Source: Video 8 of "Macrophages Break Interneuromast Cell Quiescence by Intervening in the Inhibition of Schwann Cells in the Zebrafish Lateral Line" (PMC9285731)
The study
The authors remove neuromasts (lateral line sense organs) from zebrafish larvae by fin amputation or chemical-genetic ablation, and test how interneuromast cells (INCs), Schwann cells and macrophages take part in regeneration. They also look at normal development.

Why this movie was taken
It belongs to the development part, in which the second posterior lateral line primordium (2nd pLLp) migrates along the path of the first lateral line. Genotype is not stated for this movie; the matching figure used 4-day larvae with mpeg1:mCherry (macrophages, red), FoxD3:GFP (Schwann cells, green), Et(HG7L) (INCs and mantle cells, green) and cldnb:NTR-hKikGR (dots in lateral line cells; green, but photoconvertible to red, so red dots are not necessarily macrophages). Single merged panel; solid arrow, INCs; open arrow, 2nd pLLp. The clock runs 00:00 to 11:58, probably hours:minutes, so about 2 min per frame over 360 frames. Scale bar 25 µm. Microscope not stated for this movie.

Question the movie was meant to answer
Where are macrophages relative to the INCs and the 2nd pLLp during development, and how do they behave over time?

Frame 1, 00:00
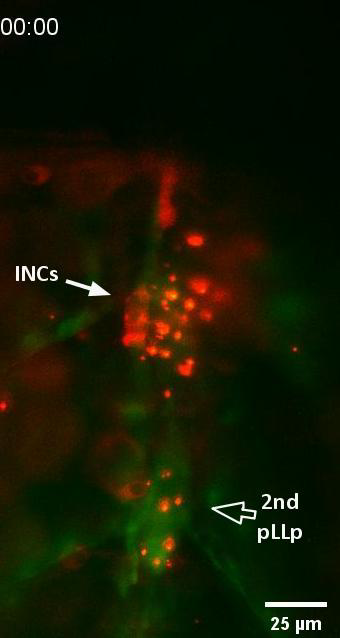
The posterior lateral line is a chain of sense organs (neuromasts) laid along the trunk and tail by a migrating primordium. The first primordium leaves behind neuromasts joined by a thin string of interneuromast cells (INCs), which are latent progenitors. From other work, Schwann cells on the underlying nerve keep INCs quiescent through ErbB signalling, and a second primordium later migrates tailward along the same path. When INCs are released from this inhibition, they can proliferate and form extra neuromasts. The movie asks where macrophages, the tissue's mobile phagocytes, sit as the two populations come together, and whether they patrol, linger or respond.

At the start, the second primordium is a compact group still separated by a few tens of micrometres from the marked INC region, though a faint strand suggests a shared track. Small puncta in both groups probably mark lateral line cells carrying cldnb:NTR-hKikGR, partly photoconverted, so they cannot be counted as macrophages. Better macrophage candidates are the larger, irregular mpeg1:mCherry-like bodies: one flanks the INCs, and another is stretched along the strand beyond them, as if following it. None of comparable brightness abuts the primordium. Contact and motility cannot be judged from one frame.

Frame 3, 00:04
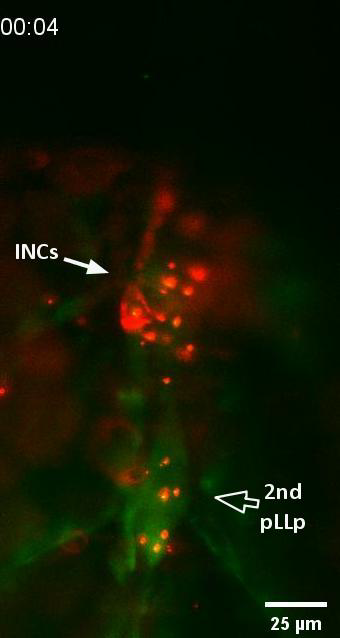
Macrophages are reshaping around the INCs, while the lateral line populations hold their spacing. Most of the change comes between 00:02 and 00:04. The mpeg1:mCherry-like cell flanking the INCs turns from a blocky patch into a rounded, cup-shaped body with a thin arm reaching among the puncta. The stretched cell along the strand now tapers back toward the INCs, its near end about 20 µm closer. Such rapid extension fits actin-driven probing by a patrolling macrophage, but the field and focus shifted in the same step, so part of the change may be newly focused processes.

A small punctum now overlaps the cup-shaped cell. It could be engulfed lateral line material or simply lie above or below it, and this view cannot separate the two.

Puncta in the 2nd pLLp and INCs shift together, so the primordium made no measurable advance toward the INCs. A few minutes is probably too short to detect its collective migration.

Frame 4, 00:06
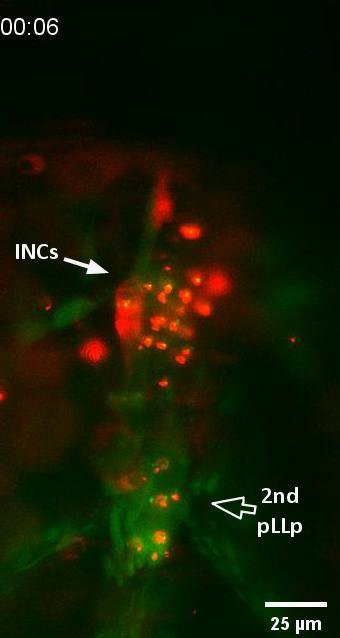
The macrophages beside the INCs look as though they are probing and withdrawing without travelling. The mpeg1:mCherry-like cell flanking the INCs has lost its cup shape and thin arm and is again a compact block along their edge. The cell on the strand has pulled its near end back by about 20 µm, exposing a faint process that could be INC or Schwann cell. Extension and retraction within minutes fits actin-driven surveillance, but many more puncta are now sharp, so focus shifted again. Because both changes reversed, the earlier extension is weaker evidence of true reshaping than I suggested.

The small punctum still overlaps the flanking cell, which makes chance overlap a little less likely but does not show engulfment. Bright round bodies now flank the INCs; the one with rings is out of focus, so they are probably revealed by depth rather than newly recruited.

The 2nd pLLp has not measurably advanced.

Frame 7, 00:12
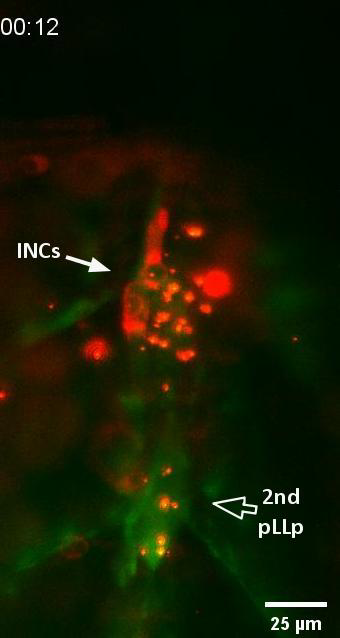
The macrophage on the strand is now crawling toward the INCs, so my earlier "probing without travelling" no longer holds for this cell. It first sends a thin process along the strand, then its body fills that path and its rear follows. Both ends shift about 15 µm over 6 min, and this front-then-rear order fits actin-driven migration better than a focus change. The strand may serve as its track, and its front now reaches the edge of the INC cluster.

The macrophage flanking the INCs stays put but has hollowed, with signal gathered in its rim and base. It could be holding a large vacuole or wrapping a neighbouring cell; engulfment remains unproven.

A spindle-shaped mpeg1:mCherry-like body lies beside the 2nd pLLp only at 00:08, and a streak appears beyond it at 00:10. One cell would have moved at about 27 µm/min, far slower than blood flow but roughly ten times the 2.4 µm/min of macrophages on the uninjured larval heart (PMC7604347). It may be an unusually fast crawler, or there may be two cells. The primordium shows no measurable advance.

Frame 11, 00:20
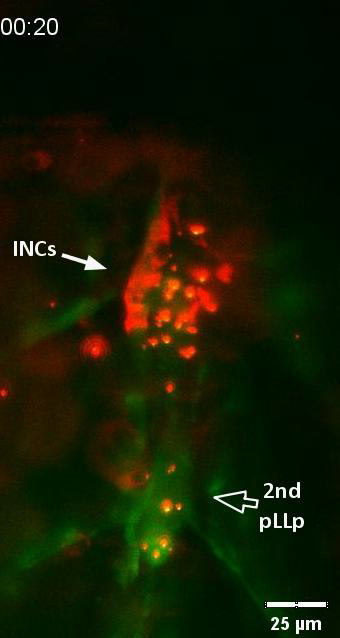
A further macrophage is probably entering the INC cluster. The large round mpeg1:mCherry-like body at its edge elongates from 00:16, becomes lobed at 00:18, and by 00:20 reaches among the INC puncta, leaving a smaller rounded part outside. This polarised shape change shows that it is a motile cell, correcting my view that it was merely revealed by focus.

On the opposite edge, the strand macrophage and the flanking macrophage now form one continuous band, by contact or overlap. Their hollows persisted until 00:18 and are gone at 00:20, so they were transient vacuoles or gaps between processes; engulfment remains unproven.

mpeg1:mCherry-like bodies appear beyond the 2nd pLLp (00:14), against it (00:16), then between it and the INCs (00:18). This order is what one cell running back toward the INCs would give, but the last step needs about 39 µm/min, very fast for a crawling macrophage, so several cells remain possible. If it is one cell, it may also contribute to the band beside the INCs at 00:20. The primordium shows no measurable advance.

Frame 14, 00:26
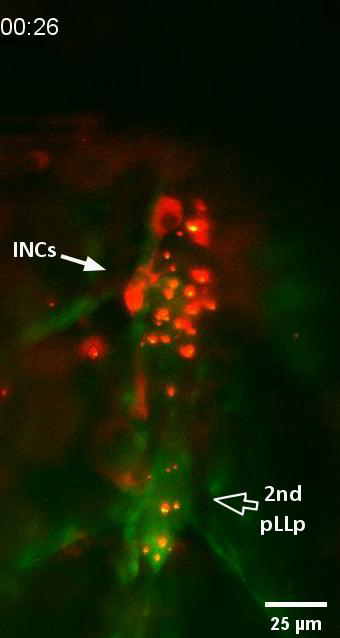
The macrophages along the INCs are making and breaking contact within minutes rather than settling. The band I described on the INC edge separates by 00:22, so it was two cells touching or overlapping. The strand macrophage thins its link and gathers into a rounded, hollow body farther out; at 00:24 it briefly arches toward a neighbouring mpeg1:mCherry-like body, then withdraws. Its approach to the INCs was therefore probably an excursion, not sustained migration. The flanking macrophage contracts into a teardrop with a process toward the INC puncta.

On the opposite edge, the entering macrophage loses its outer rounded part and becomes a solid block at 00:22. By 00:26 mostly separate patches remain there, so it may have thinned, moved deeper or left. INC puncta largely hold their arrangement throughout, suggesting that these visits do not disrupt the cluster.

At 00:26 a streak about 30 µm long appears along the path between the INCs and the 2nd pLLp: a newly arrived macrophage or a long process, undecidable from one appearance. The primordium shows no measurable advance.

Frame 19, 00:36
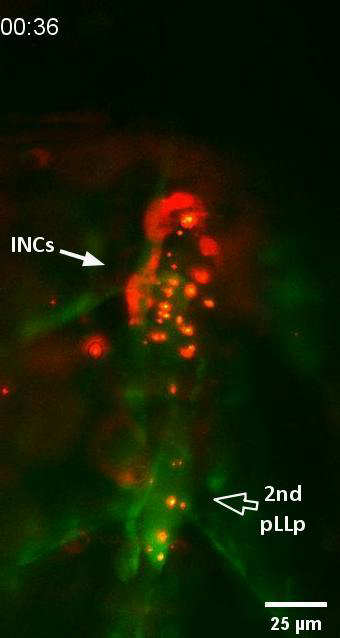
The macrophages along the INCs are joining up again. From 00:30 the strand macrophage arches toward its mpeg1:mCherry-like neighbour, and by 00:32 they form one band curving around a bright punctum that barely moves. This reach persists to 00:36, unlike the brief one at 00:24, and fits sampling or early wrapping of lateral line material, though uptake is not shown. The flanking macrophage broadens and develops another passing hollow, then by 00:34 reconnects with the strand macrophage through a thin bridge. Contact or overlap remains possible in both places.

On the opposite INC edge, a macrophage-like body swells by 00:30 and is gone by 00:34, so that side too is visited transiently.

A spindle-shaped body lies beside the 2nd pLLp at 00:28–00:30, and another streak lies between it and the INCs at 00:32. Such repeats suggest a shared tract or vessel; the body's two-frame stay argues against free circulation for that cell. The primordium's shift of about 2 µm is too small to call migration.

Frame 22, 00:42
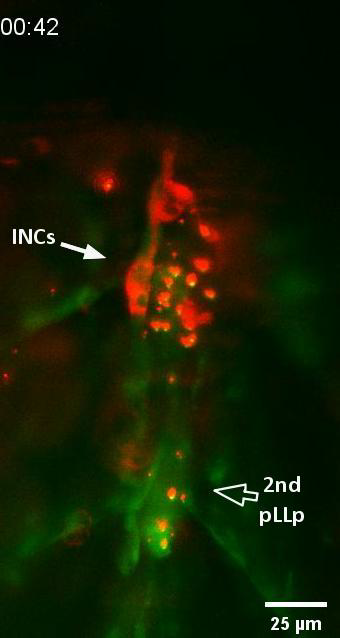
A macrophage now appears to sweep along the far edge of the INC cluster, while the strand macrophage lets go. By 00:38 the band between the strand macrophage and its neighbour reaches down that edge; at 00:40 it thins into hollow loops with a trailing process, and by 00:42 it has broken. A lobed mpeg1:mCherry-like body then sits among the lower INC puncta, probably the neighbour after a rapid crawl, though a cell arriving from another depth is possible.

The bright punctum they enclosed seems to shift about 12 µm with the neighbour while INC puncta hold their pattern. If it is the same punctum, this suggests cargo being carried, but does not prove uptake.

The strand macrophage rounds up and extends a process away from the INCs, yet keeps its thin bridge to the flanking macrophage, making that link steadier than earlier contacts. Small bodies at successive positions past the INCs could be one passing cell. The 2nd pLLp has not measurably advanced.

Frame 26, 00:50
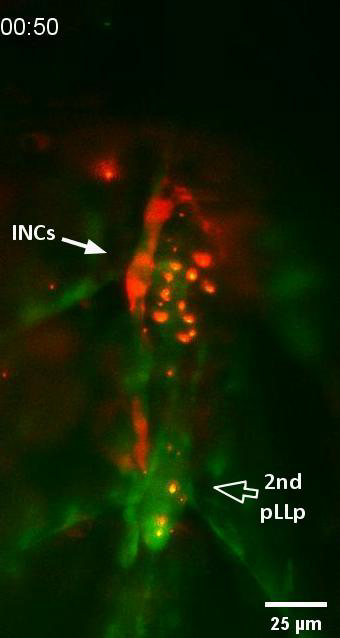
The macrophages are retracting from one side of the INCs while a macrophage now reaches the 2nd pLLp. By 00:44 the lobed body among the lower INC puncta is gone, yet the neighbour is still beside the cluster, larger and holding a bright punctum. The lobed body was therefore more likely a separate cell than the neighbour after a sweep, and my cargo-carrying idea is weaker.

The strand macrophage withdraws its outward process and rounds up nearer the INCs, while its bridge to the flanking macrophage persists, favouring a sustained association. The neighbour's arm thins and fades. The flanking macrophage's hollow closes by 00:48 as its tail narrows toward the primordium.

A forked process or cell appears below the INCs at 00:48; at 00:50 a spindle about 30 µm long touches or overlaps the near edge of the 2nd pLLp. One cell would need about 16 µm/min, so two cells are possible. INC puncta hold their pattern, and the primordium has not measurably advanced.

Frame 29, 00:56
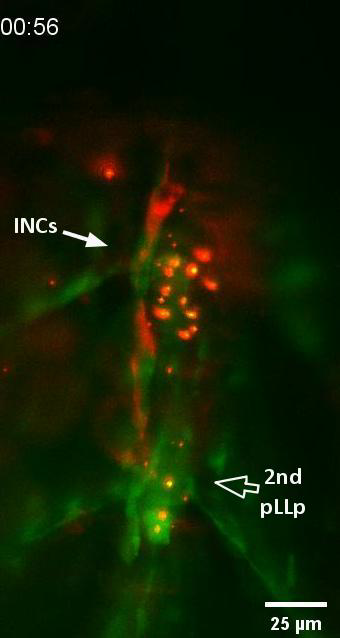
The flanking macrophage has left the INCs and is crawling along the strand toward the 2nd pLLp. It compacts at 00:52 with a narrow process pointing that way, and by 00:54 its body follows. By 00:56 it is drawn out past the INCs, its rear about 20 µm farther along; this extend-then-follow order fits actin-driven crawling. Its thin lower part nearly reaches the primordium but could be a second, overlapping cell.

Its bridge to the strand macrophage thins and breaks between 00:52 and 00:56, so my "sustained association" was only a longer contact. The vacated stretch exposes an intact strand, probably INC or Schwann cell, suggesting the macrophage lay along it. The strand macrophage stays, tapering toward the INCs.

The spindle beside the primordium is gone at 00:52, when a streak appears beyond it for one frame. One cell would need about 29 µm/min, close to the earlier fast passages along this flank, so one fast cell is as good an explanation as two. INC puncta hold their pattern; the primordium has not measurably advanced.

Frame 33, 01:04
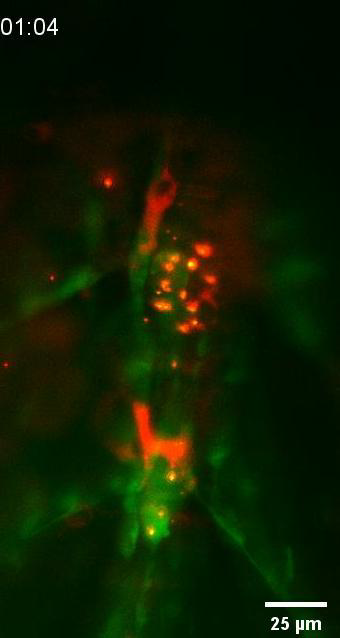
The macrophage that left the INCs has completed a directed crawl to the 2nd pLLp and is now spreading across the primordium's side facing the INCs. Its slender front stays near the primordium until 01:02 while its rear shortens toward it at about 4 µm/min, then faster, covering roughly 40 µm in all. This fits a front that holds on while actomyosin contraction pulls up the rear. The body also consolidates into one continuous rod, so the thin lower part I thought might be a second cell probably belonged to it.

Between 01:02 and 01:04 it sends a broad arm about 20 µm sideways, with short processes among the primordium's puncta. That could be surface sampling or a turn to a new path; overlap shows neither uptake nor signalling.

The strand macrophage stays by the INCs, its outer end hollowed again. Puncta in the INCs and primordium shift together by only 2–3 µm, so the macrophage has come to the primordium, not the reverse.

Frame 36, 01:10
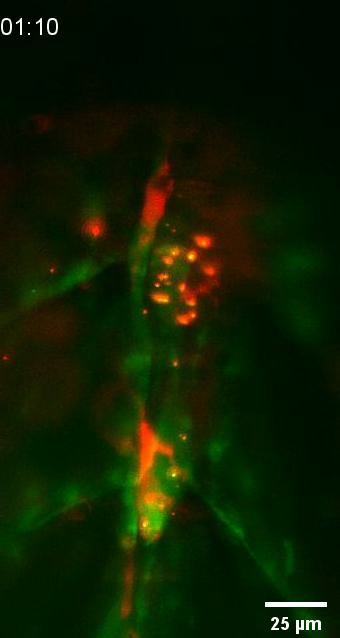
The macrophage at the 2nd pLLp withdraws its sideways arm and redirects along the primordium's flank, favouring brief surface sampling over the turn to a new path I also suggested. The arm bends around nearby puncta at 01:06, then thins to a forked stub by 01:10. A punctum appears where the arm had been, so that contact gives no evidence of uptake. Meanwhile the body lengthens down the flank from 01:06 to 01:08 and its rear narrows to a thin tail, consistent with actin-driven extension on the new side.

At 01:10, mpeg1:mCherry-like signal overlies the primordium's deeper puncta, perhaps a spreading process, and a streak about 30 µm long appears beyond it. One cell reaching that far would need over 20 µm/min, so the streak is more likely another macrophage.

The strand macrophage stays by the INCs while its hollow largely closes, again a transient feature. The primordium has not measurably advanced.

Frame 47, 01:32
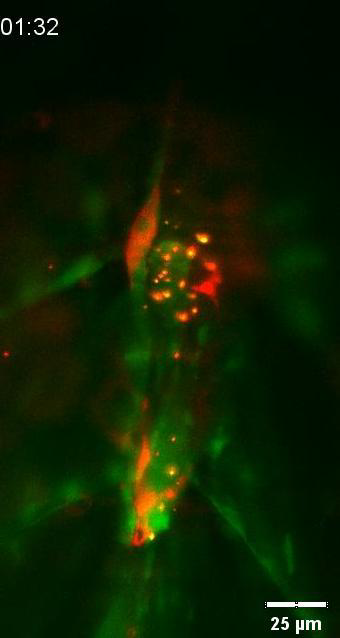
The strand macrophage moves down along the INC flank by repeated probing, then commitment. It reaches alongside the INCs at 01:14, pulls back by 01:18, sends out a thinner process at 01:24 and withdraws that too. By 01:32 its body has nonetheless shifted about 13 µm and lies against the cluster. This stop-start pattern fits actin-driven protrusion with only some extensions stabilised, perhaps by adhesion to the strand. Its dark oval could be a nucleus or vacuole.

On the opposite edge, faint mpeg1:mCherry-like signal becomes a crescent at 01:14, then a branched, roughly triangular macrophage that remains, dimming briefly at 01:24, until 01:32. This stay of about 18 min weakens my view that this side receives only fleeting visits. Uptake is not shown.

The macrophage on the 2nd pLLp loses its side stub, briefly extends toward the INCs, then retracts. From 01:24 its signal reaches the primordium's far tip, ending in a small ring at 01:32; a second cell there is possible. The primordium has not measurably advanced.

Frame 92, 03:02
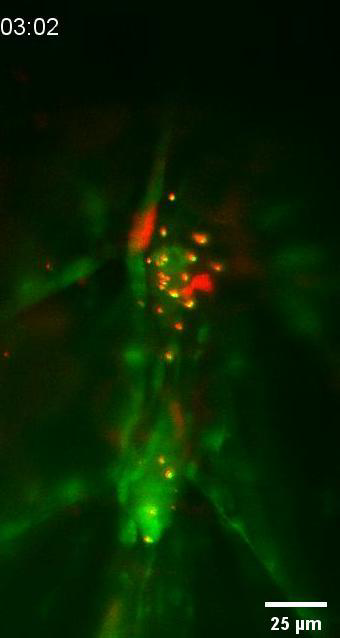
The macrophages leave the 2nd pLLp after a long visit, while two remain at the INCs. mpeg1:mCherry-like signal on the primordium is forked at 01:48, a lobed body lies just past its far tip by 02:02, and a cell stays on its flank until about 02:22. By 02:32 the flank is clear and a streak lies beyond the tip, so departure by crawling along the shared path is plausible, probably by at least two cells. The primordium keeps its puncta and shape, so over an hour of contact left no visible damage.

A different behaviour follows. A bright cell appears by the INCs at 02:32, between the groups at 02:34 and on the primordium at 02:36, about 28 µm/min if it is one cell, and does not settle. A thin branched macrophage moves more slowly from below the INCs at 02:44 toward the primordium's near end by 03:02.

On the INCs' far edge, a macrophage remains throughout, alternating between branched and compact. The strand macrophage also stays, but its leading end retracts about 13 µm.

The primordium does move, but away from the INCs: most of its puncta lie about 3 µm farther off than at 01:32, and the rearmost about 10 µm.

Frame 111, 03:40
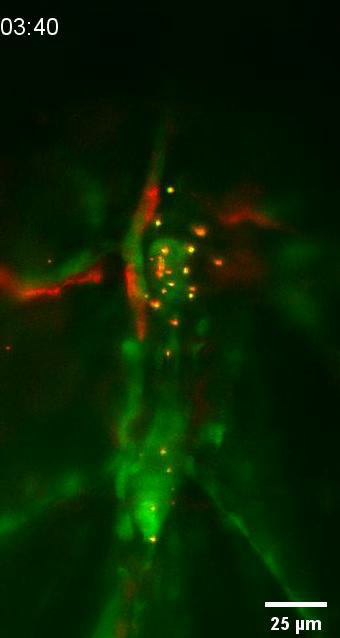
A fast mpeg1:mCherry-positive cell runs the length of the shared path while slower macrophages change places. It lies beyond the 2nd pLLp at 03:32, on its flank at 03:34–03:36, between the groups at 03:38, beside the INCs at 03:40 and on the strand past them at 03:42. This covers nearly 170 µm in 10 min, about 17 µm/min, and the unbroken sequence favours one cell over separate visitors. A similar run at 03:04–03:08 passes from the primordium to the INC flank. Both pass the lateral line cells without stopping, so this looks like transit rather than inspection. Such speed is unusual for a macrophage, and mpeg1 also labels other fast cells, such as skin metaphocytes (PMC7237208).

The far-edge macrophage rounds into two lobes by 03:14, shrinks by 03:28 and is gone by 03:34, so it was a long visitor rather than the lasting resident I described. Another lingers just past the primordium's far tip from 03:08 to about 03:30. A stretched cell over 40 µm long lines up with a side branch by 03:38, probably crawling along nerve or glia.

The INC puncta largely keep their pattern, and the primordium holds its position over these 38 min.

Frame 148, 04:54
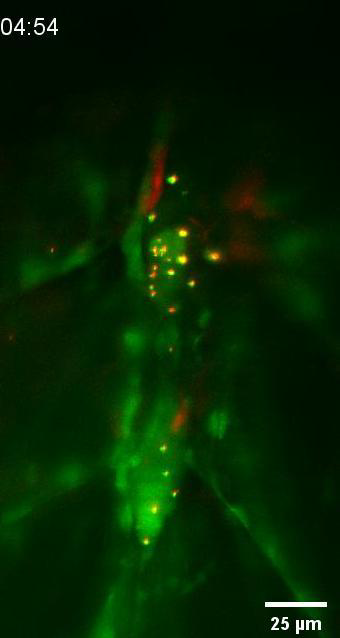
A macrophage most likely engulfs lateral line material on the INCs' far edge. It reaches an outlying punctum at 04:06 and covers it by 04:10. By 04:12–04:16 the punctum sits inside a rounded, ring-like cell. The punctum then shifts about 5 µm to the ring's rim, and its unconverted KikGR signal drops steeply between 04:16 and 04:22, while a neighbouring punctum stays sharp and bright. An empty ring remains, then collapses and withdraws. Wrapping, displacement inside the cell and loss of signal in that order fit uptake and acidification or breakdown better than loss of focus, although one optical view cannot prove it.

Another macrophage leaves the lower end of the INCs at 04:28 and crawls along the strand at about 3 µm/min to the 2nd pLLp's near edge, where it shortens but stays. A fast cell passes from the primordium to the INC flank at 04:36–04:40, about 26 µm/min.

The strand macrophage slides down beside the INCs by 04:04, hollows, then withdraws outward from 04:30, repeating its shuttle.

The primordium's puncta move 3–6 µm farther from the INCs, now a clear slow advance in that direction.

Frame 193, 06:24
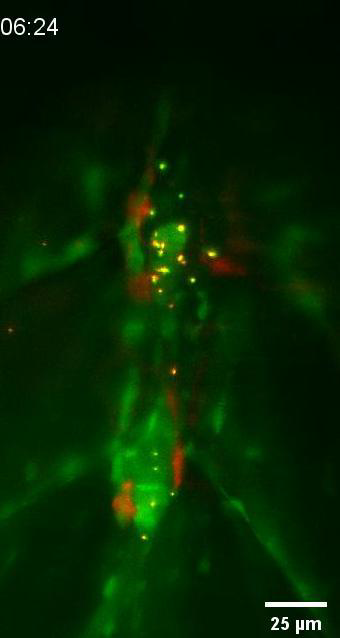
Macrophages cross the 2nd pLLp, and one travels from it back to the INCs. A macrophage enters along a side branch at 05:10 and stretches across the primordium at 05:14, forming a band with another on the opposite flank until about 05:30. The two sides then separate, and from 05:28 to 05:50 one cell climbs the strand from the primordium to the INC flank, about 75 µm at 3–4 µm/min. Such crawling links the two groups in both directions. Faster cells pass the other way without settling at 05:16–05:22 (about 23 µm/min) and 06:12–06:20 (about 15 µm/min). At 06:24 macrophages again lie on both of the primordium's flanks.

The strand macrophage moves outward by 05:24, stretches back along the strand by 06:08 and then rounds up beside the INCs, with another body farther along that flank.

On the far edge, a macrophage wraps an outlying punctum at 05:08 and compacts beside it. This punctum survives over an hour of contact, so wrapping does not always lead to uptake.

A lone punctum between the groups shifts about 11 µm toward the primordium, perhaps with a moving INC. The primordium's leading puncta move only about 1 µm, while its rearmost closes up by about 4 µm.

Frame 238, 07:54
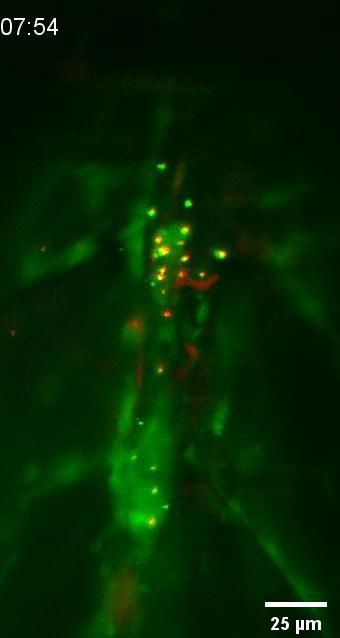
Macrophages turn over along the whole shared path, with fast transits laid over slower crawling. One bright cell starts beyond the INCs on the strand at 07:08, passes beside them by 07:12, lies on the 2nd pLLp at 07:16–07:18 and is past its far tip by 07:20, about 185 µm at 16 µm/min. Another makes a similar run at 06:58–07:06. Both are brighter than the long-watched strand macrophage, which suggests that they come from outside the field and have bleached less.

The strand macrophage sends a thin process toward the INC puncta at 06:54 and fades to thin remnants by 07:24. Signal gathers there again by 07:40 and crawls along the strand toward the primordium at about 4 µm/min, so this may be the same cell leaving. One visitor to the primordium moves up to the strand by 06:30, crosses it, returns down the other flank by 06:46 and passes the tip. A branched macrophage sits beside the primordium from about 07:10 until 07:36.

On the INCs' far edge, a macrophage curves beneath outlying puncta by 07:54, and the large one survives.

The lone punctum retreats about 7 µm, then mostly returns. The primordium's puncta move 5–9 µm farther from the INCs, a renewed advance.

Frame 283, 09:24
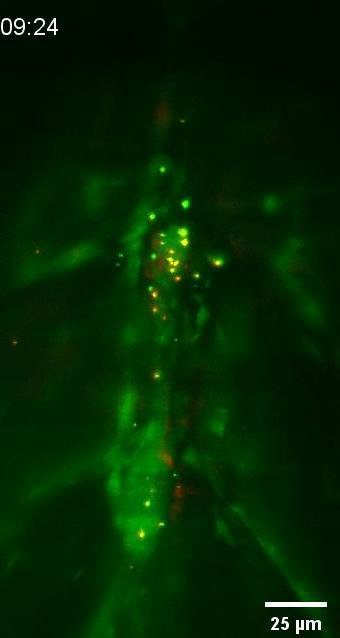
Macrophages shuttle between the INCs and the 2nd pLLp. The cell that was crawling down the strand reaches the primordium's flank by about 08:00 and stays until about 08:34. Another leaves the INC flank at 08:34, reaches the primordium's near end by about 08:48 and is back beside the INCs by 09:00, moving at roughly 5–9 µm/min. This round trip shows that the path is used reversibly by what is probably one cell. A brighter, faster cell comes from beyond the primordium's far tip at 08:54, pauses beside the INCs at 09:04–09:08 and passes beyond them by 09:14, about 200 µm in all.

On the INCs' far edge, a macrophage compacts among the puncta by 08:08, and an elongated one reaches the lowest punctum at 08:18–08:24. That punctum shifts about 7 µm toward the primordium by 08:28, then returns, so it may have been pulled, although cause is unproven. A rounded body on the opposite INC edge at 08:54 spreads into faint signal by 09:24.

By 09:24 other macrophages line the primordium's opposite flank. Its puncta move only 0–3 µm farther from the INCs, so the advance slows.

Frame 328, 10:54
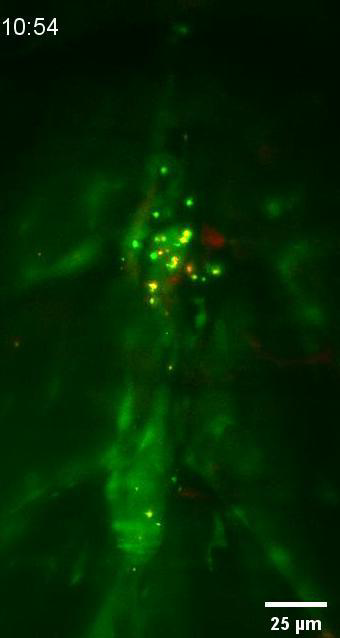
One fast mpeg1:mCherry-positive cell makes a round trip along both lateral line groups. It starts beyond the INCs at 09:48, runs down their flank and the strand at about 11 µm/min, reaches the 2nd pLLp's far flank by 10:00, pauses for a few minutes, reverses at 10:04 and is back beyond the INCs by 10:14. It turns without entering either group, so the path seems to guide it in both directions.

A slower macrophage leaves the primordium's opposite flank by 09:36, stretches over 30 µm beside the strand at 09:40 and reaches across the strand at 10:02. Signal then moves down the other side to the primordium's flank by 10:18, probably the same cell. These slender shapes fit crawling along glia or nerve.

Faint macrophage signal on one INC edge fades by 10:08 as signal appears on the opposite, lower edge, compacting among the puncta by 10:40 and thinning by 10:54. A return crossing or a second cell would fit. A rounded macrophage joins that side at 10:54. Outlying puncta persist.

A small body by the primordium's flank barely moves for 90 min, so some contact may be sustained. The primordium's puncta move 0–4 µm farther from the INCs.

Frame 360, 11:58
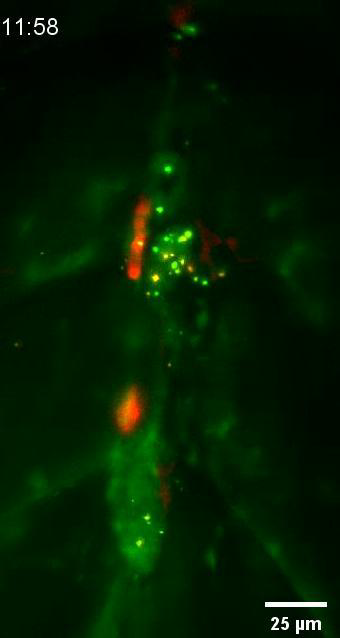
A macrophage most likely takes up a second piece of lateral line material. From 11:06 processes link the strand macrophage, now at the INCs' outer end, to the branched one on their far edge. An outlying INC punctum on this link holds its place until 11:12, is drawn 8–9 µm to the strand macrophage at 11:14, dims within it at 11:16–11:18 and is gone by 11:20, while neighbouring puncta keep their signal. This order fits engulfment better than loss of focus. The branched macrophage stays for the remaining half hour and more.

The strand macrophage backs off by 11:28. A bright cell then runs from the strand past the INCs and the whole primordium at 11:36–11:44, about 23 µm/min. More fast cells follow; two meet between the groups by 11:54 as one body about 50 µm long, and part by 11:58 into a rod about 33 µm long beside the INCs and a compact cell at the primordium's near end. The punctum under the rod was already there, so overlap alone does not show uptake.

The primordium moves another 2–4 µm from the INCs. Over 12 h its puncta have advanced about 23–30 µm, roughly 2 µm/h, while macrophages repeatedly passed both groups; what they do for either remains unproven.

